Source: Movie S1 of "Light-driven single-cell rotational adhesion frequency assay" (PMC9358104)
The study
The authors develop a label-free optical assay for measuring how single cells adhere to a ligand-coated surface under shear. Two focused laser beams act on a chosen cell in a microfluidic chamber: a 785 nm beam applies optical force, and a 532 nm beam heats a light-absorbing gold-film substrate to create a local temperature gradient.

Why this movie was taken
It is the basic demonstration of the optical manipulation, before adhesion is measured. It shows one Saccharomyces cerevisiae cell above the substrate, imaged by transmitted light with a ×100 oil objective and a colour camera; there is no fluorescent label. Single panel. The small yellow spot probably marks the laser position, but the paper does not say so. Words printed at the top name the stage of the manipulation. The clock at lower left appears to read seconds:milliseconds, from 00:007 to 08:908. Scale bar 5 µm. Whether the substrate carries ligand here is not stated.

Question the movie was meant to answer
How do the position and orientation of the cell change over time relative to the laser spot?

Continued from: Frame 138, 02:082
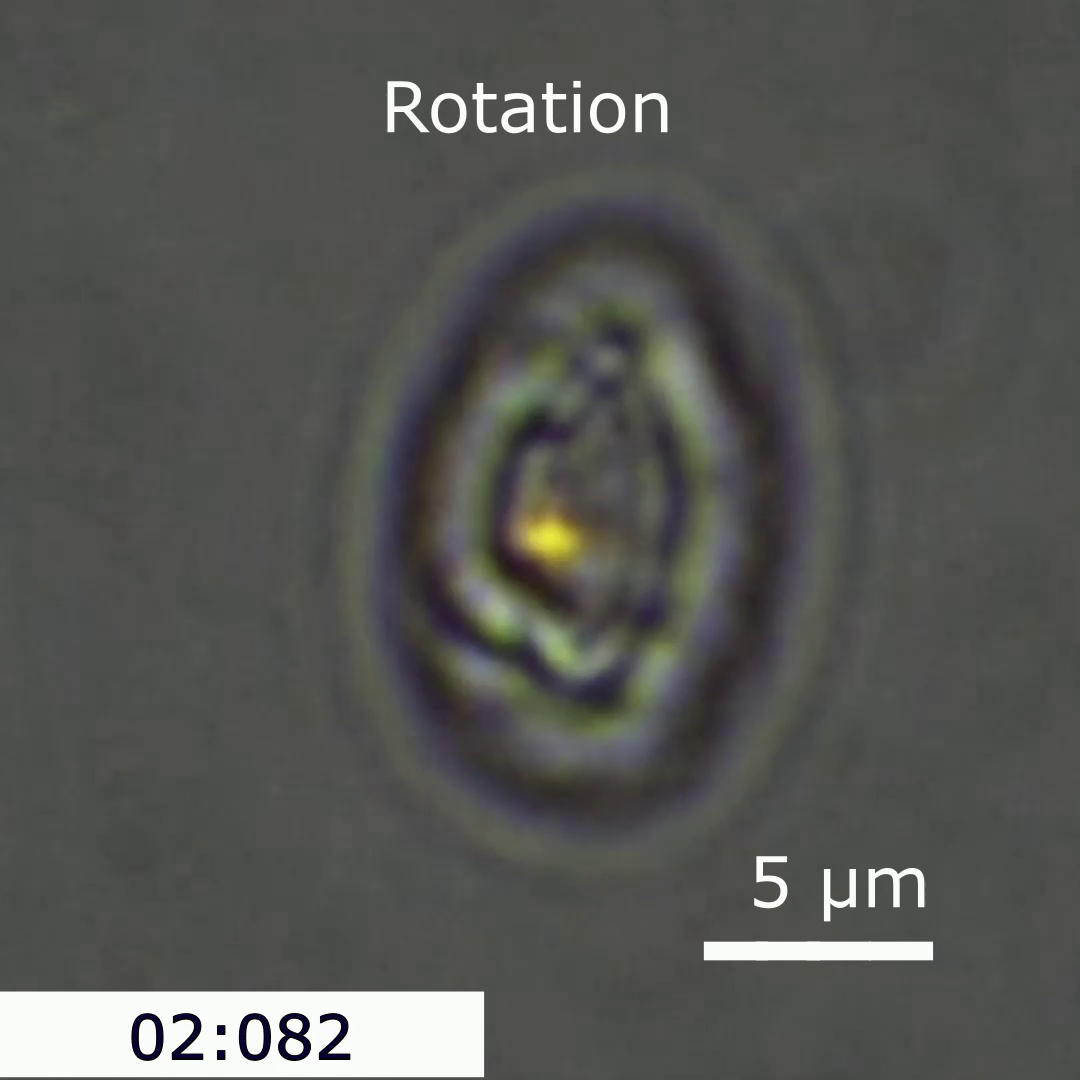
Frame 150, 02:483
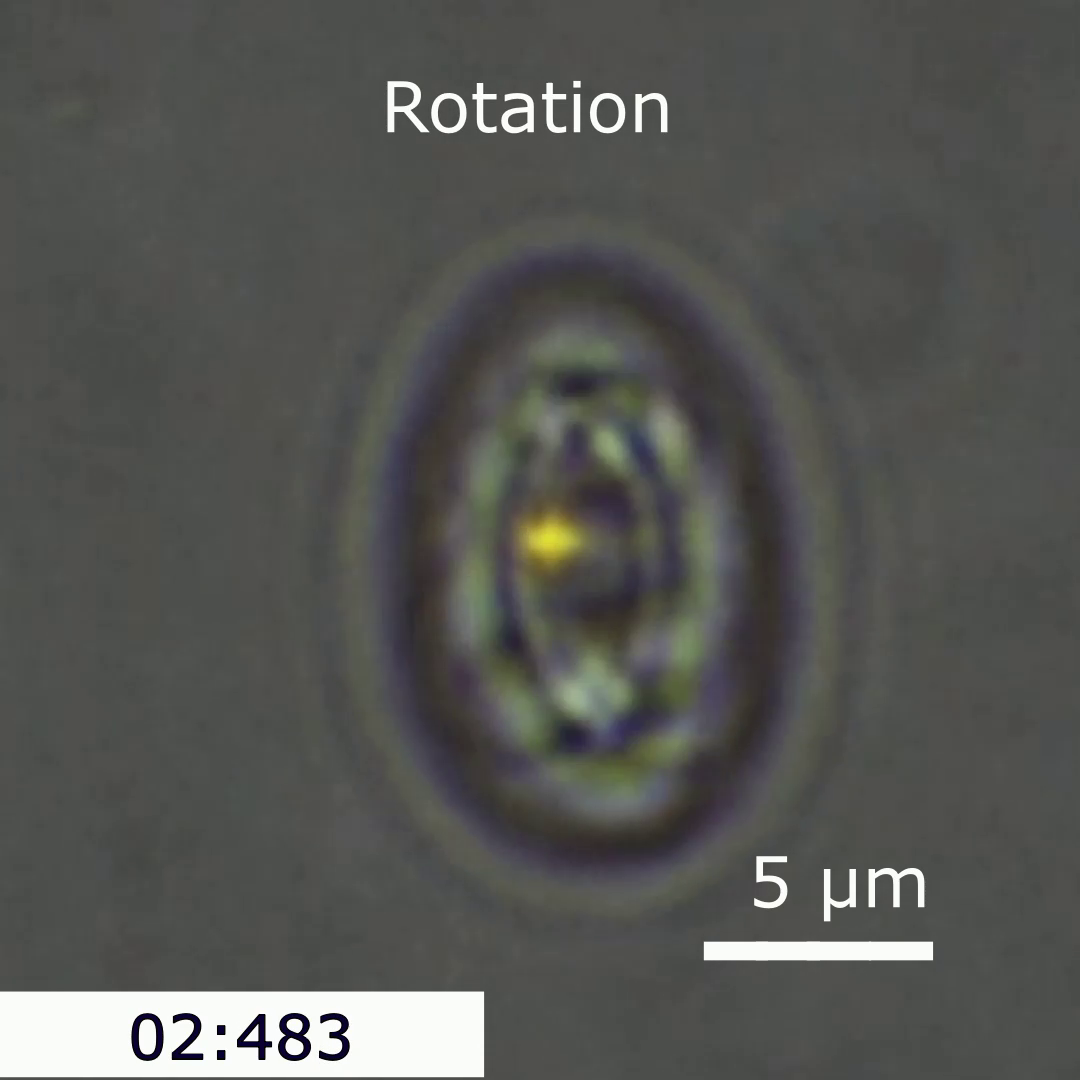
The yeast cell keeps turning while the trap holds it close, most plausibly by rolling about its long axis. Over 0.4 s the oblique boundary beside the near flank fades, dark features appear toward the opposite flank near the same end, and the pointed inner contour becomes a nearly symmetrical, nested oval. The wall and organelles probably keep their shape while a different side of the cell comes into focus; a height change could contribute.

The outline keeps its length within about 1%, so tipping out of the plane is not evident. Optical torque would tend to stand an elongated cell along the beam, so a cell that rolls while lying flat fits heat-driven flow better, without proving it. The in-plane turn is about 9°.

The cell also slides about 1.1 µm lengthwise, carrying its centre past the level of the presumed laser spot while a sideways offset near 0.9 µm persists. My earlier reading that it was settling toward equilibrium was therefore premature; its balance point may shift as it turns.

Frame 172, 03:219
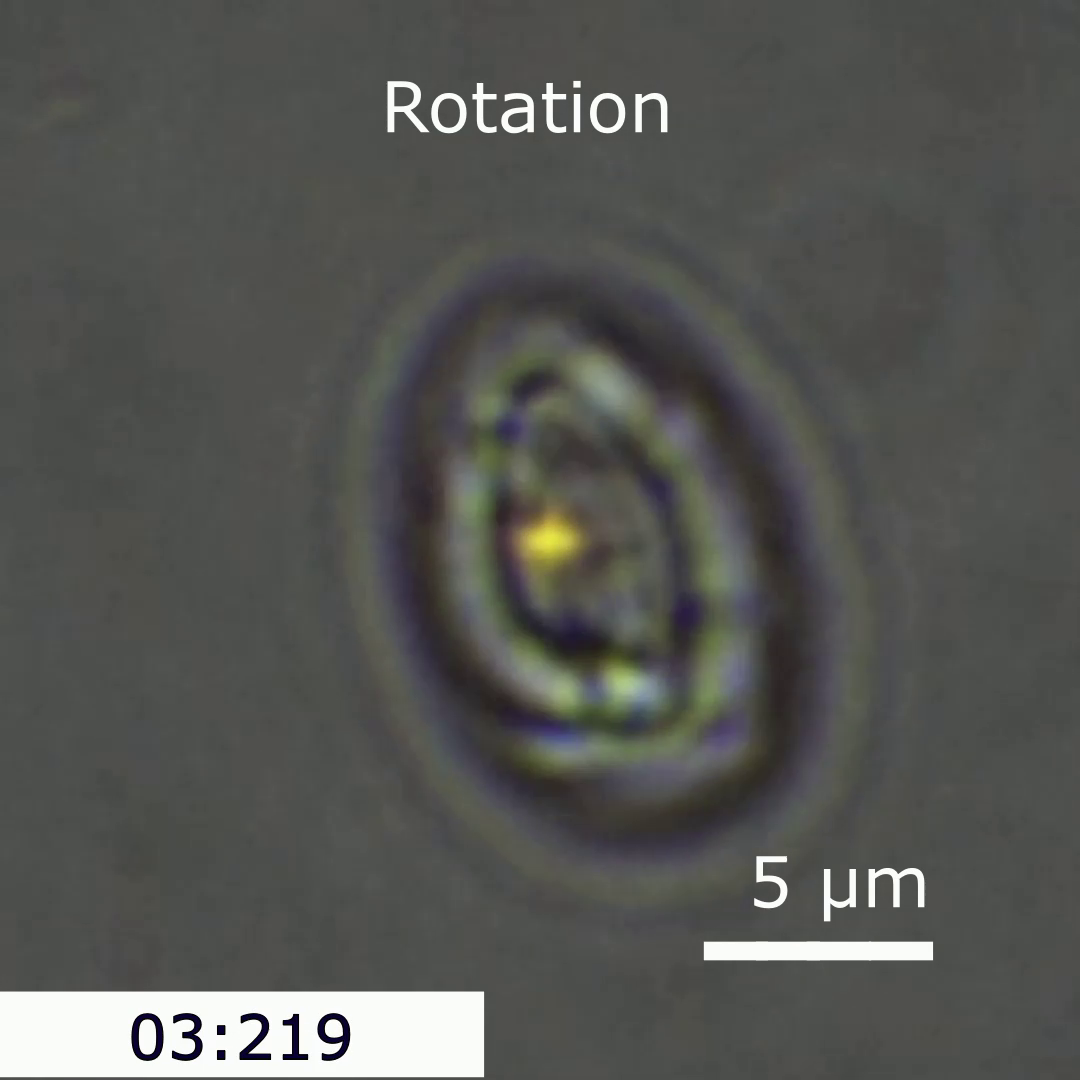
The yeast cell is rotating while held in place, mainly by rolling about its long axis, and it now seems to complete its first turn. A dark internal boundary, perhaps a vacuole edge, lies along the flank away from the presumed laser spot, then spans the cell's width by about 3.0–3.1 s, and ends against the spot-side flank. Around 3.0 s it divides off one end much as it did before the roll began a little over a second ago. That ordered sweep and return strengthen the case for a roll in one sense over simple refocusing. A bright granule, possibly a lipid droplet, flashes near the far flank at about 2.8 s and vanishes, as expected for an inclusion carried through focus.

The outline keeps its length within a few percent, so the beam is not visibly standing the cell upright. The long axis also turns about 16° in plane, nearly all after 2.85 s, a clearer turn than before.

The cell's centre first drifts to within 0.8 µm of the spot, then slides lengthwise to about 1.3 µm, with a steady sideways offset near 0.85 µm. An offset heat source would supply a steady rolling torque: on another gold-film platform, a single heating spot rolls yeast about their long axis through thermo-osmotic flow (PMC13381599). Such free turning argues against firm substrate bonds.

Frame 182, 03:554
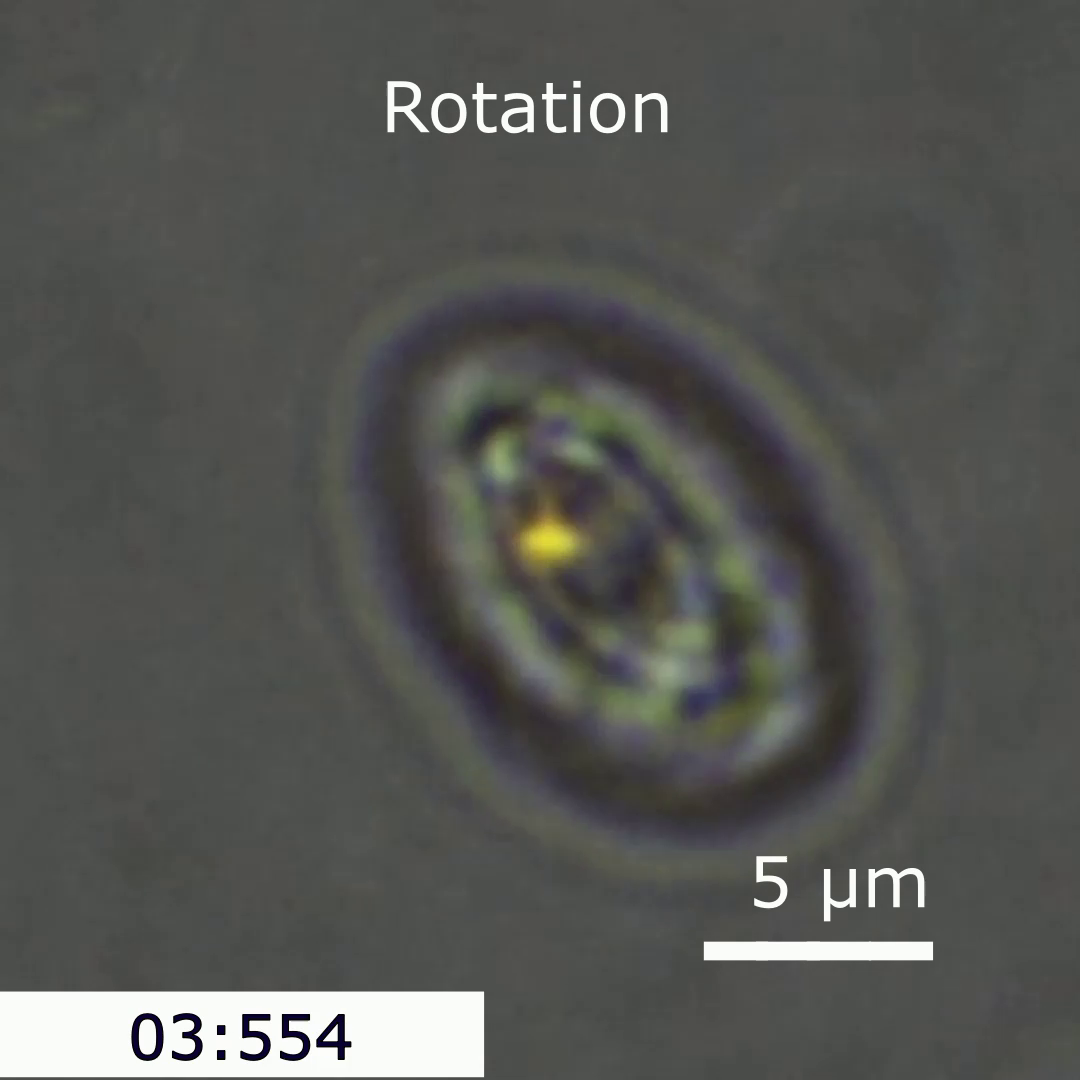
The yeast cell is now turning in the image plane as well as rolling, under a torque far above thermal noise. Its long axis swings about 20° in 0.33 s, with most of the turn after 3.29 s. The two ends move in opposite directions about a point near the cell's middle, so this is a pivot rather than a drift. Brownian rotation of a cell this size would give only 2–3° in that time. The torque needed against viscous drag is roughly 1 pN·µm, or more near the surface, as a sub-piconewton force acting about a micron off-centre could supply.

The cell probably also keeps rolling: a bright inclusion beside the spot-side flank flares near 3.39 s, then fades, and the smooth inner contour breaks into nested dark boundaries, rather like the nested face it showed about 1.1 s earlier. The outline is about 3% shorter near 3.3 s and then recovers. The long axis may therefore tip slightly, but the cell does not stand upright.

The centre is now 1.3–1.7 µm from the presumed laser spot, mostly because it has slid lengthwise. The cell is held off-centre, but the frames cannot separate optical torque from heat-driven flow.

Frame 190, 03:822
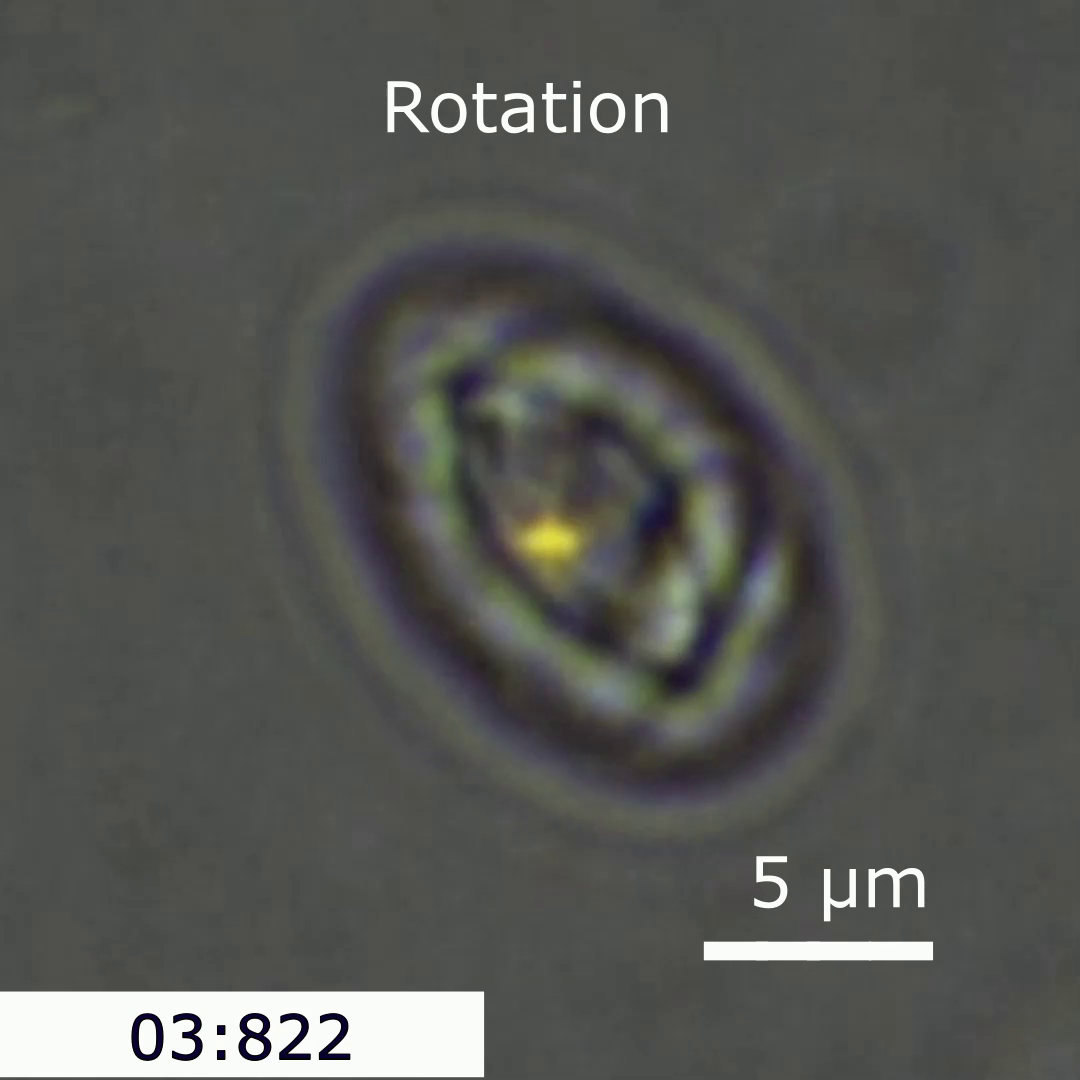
The trap is now recentring the yeast cell lengthwise while its in-plane pivot nearly stops. The cell glides about 1.3 µm along its long axis in 0.27 s, at a fairly even 4–5 µm/s, which brings its middle level with the presumed laser spot. Its centre is now about 0.8 µm away, almost entirely sideways. A restoring pull along the axis would do this, so the larger offset I saw before was an excursion rather than a fixed balance point. The long axis turns only about 1°, so the earlier in-plane torque was probably transient, or it is now balanced.

The cell keeps rolling. A bright inclusion flares near the end farther from the spot by 3.69 s, then narrows, while the broken inner contours merge into one sharp, pointed outline. The same series of faces passed about 1.1 s earlier in the same order, as a continuing turn predicts. The sideways offset barely changes during the glide, so the trap seems firmer across the cell than along it. The cell's length is almost unchanged, so it still lies flat.

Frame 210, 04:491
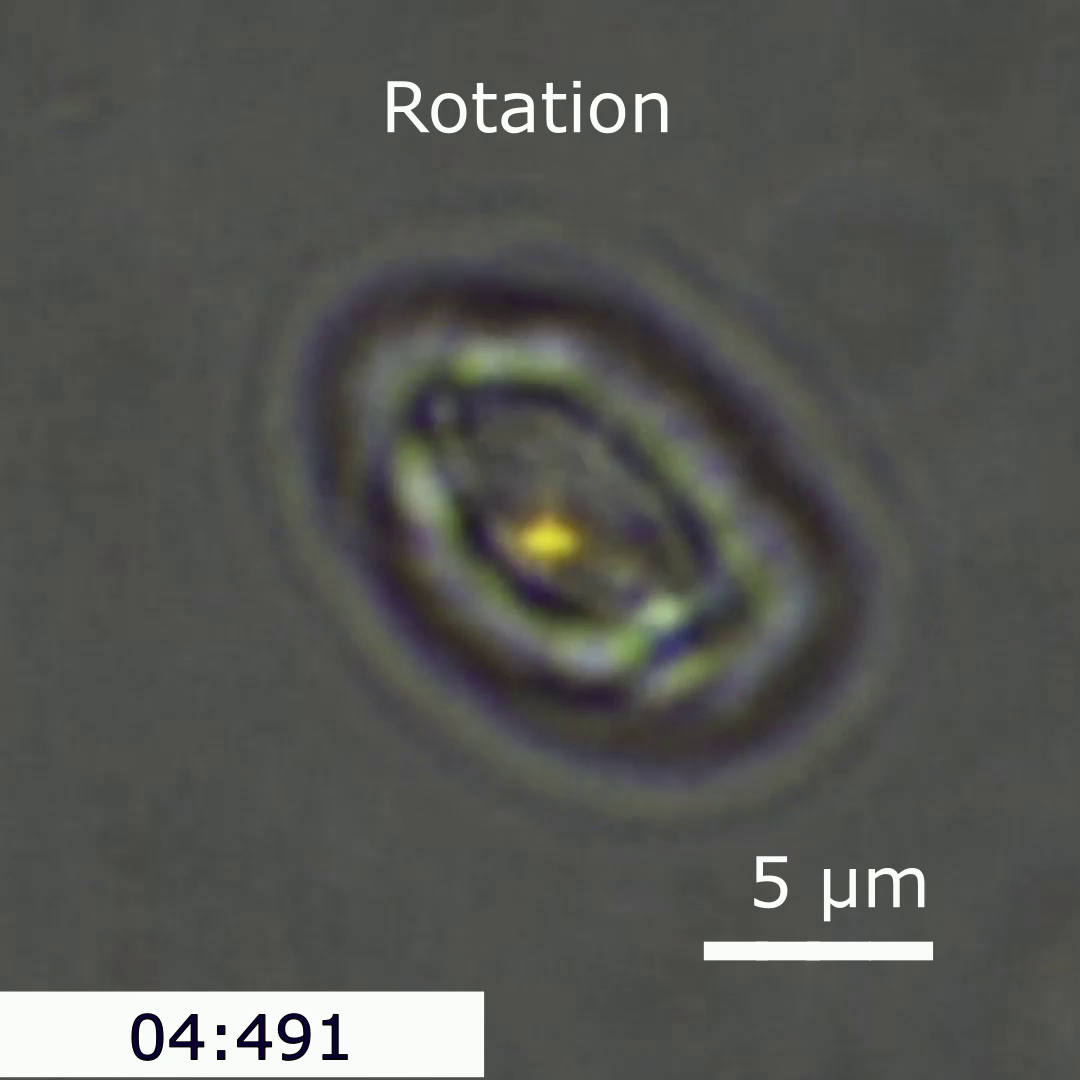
The yeast cell keeps rolling about its long axis inside the trap, and the roll is now repetitive, as expected under a sustained torque. A dark internal boundary, perhaps a vacuole edge, notches the flank away from the presumed laser spot at 4.06 s. It spans the width near one end by 4.16–4.26 s, then shifts toward the spot-side flank, leaving a smooth inner oval. This is the third such sweep, after those near 2.0 s and 3.1 s, and each runs in the same order. A bright inclusion flares on the far flank just before it, as it did about 1.1 s earlier. If these are the same structures, the cell rolls roughly once per second, requiring a few pN·µm against viscous drag. Rocking back and forth would reverse the order on alternate sweeps, so full turns are the better reading.

The long axis also turns gradually by about 11° in plane, so I was wrong to suggest that the in-plane torque had probably ended. The centre stays within about 1 µm of the spot and the outline does not shorten: the cell turns in place while lying flat. The frames still cannot separate optical torque from heat-driven flow.

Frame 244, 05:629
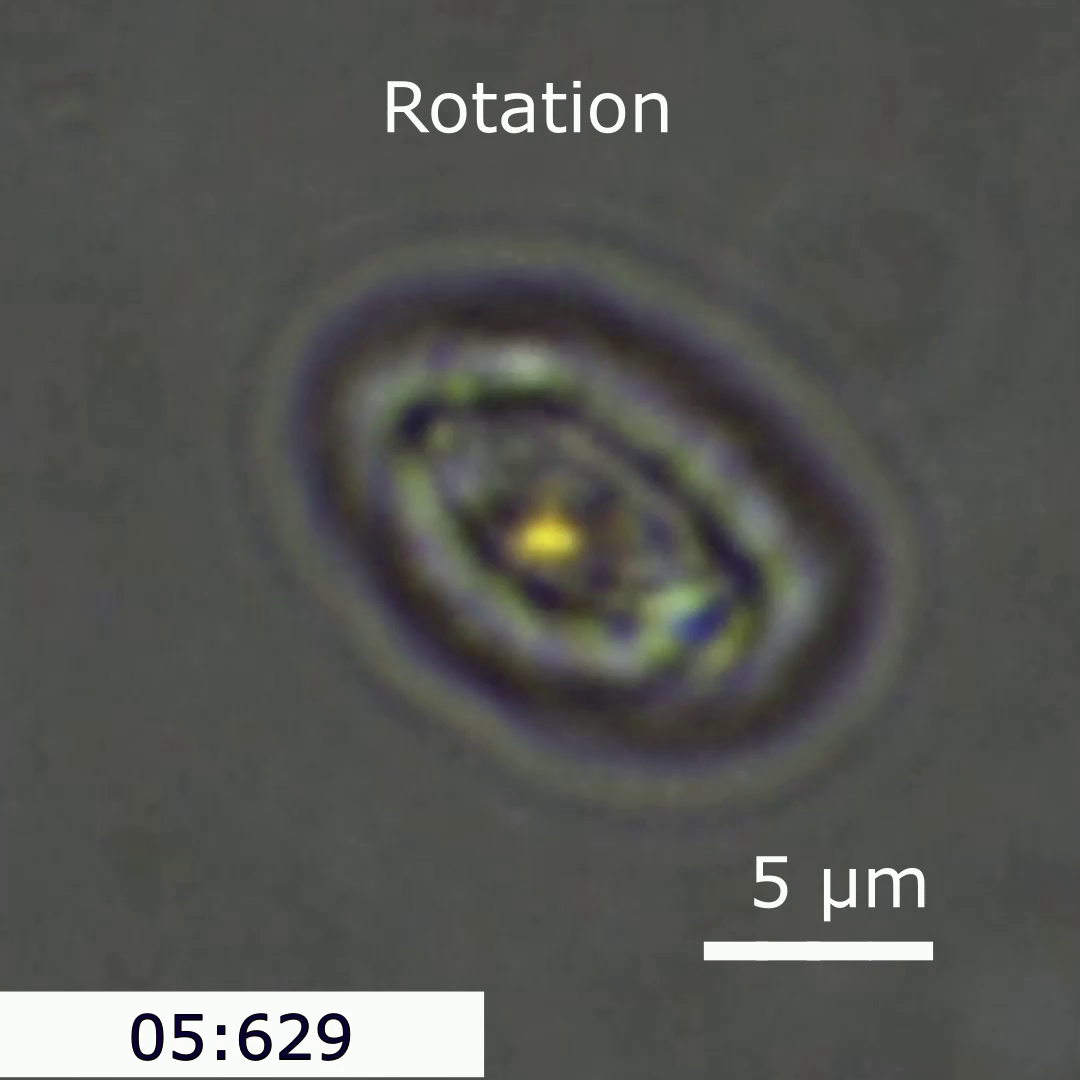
The yeast cell is now spinning steadily about its long axis in the trap. The internal boundary notches the flank away from the presumed laser spot at 5.06 s, spans the width near one end by 5.26 s, and reaches the spot-side flank by 5.43 s. Each stage comes about a second after its counterpart in the last pass, and the cell ends looking much as it did about 1.07 s before. Between passes, the structure probably crosses the opposite face, where its contours are fainter; full turns fit, back-and-forth rocking does not.

Because a rounded contour rides with the boundary and the outline bulges first on one flank and then on the other, the boundary may be the neck of a small off-axis bud rather than the vacuole edge I suggested.

The cell also shuttles lengthwise: it slides about 1.2 µm one way between 4.7 and 5.2 s, then about 1 µm back by 5.6 s, while its sideways offset stays near 0.8 µm. The trap evidently resists sideways motion more than motion along the axis. The long axis rocks by about 6° and ends 7° further round, so the earlier in-plane turn has slowed. A steady off-centre torque, optical or flow-driven, would sustain this spin.

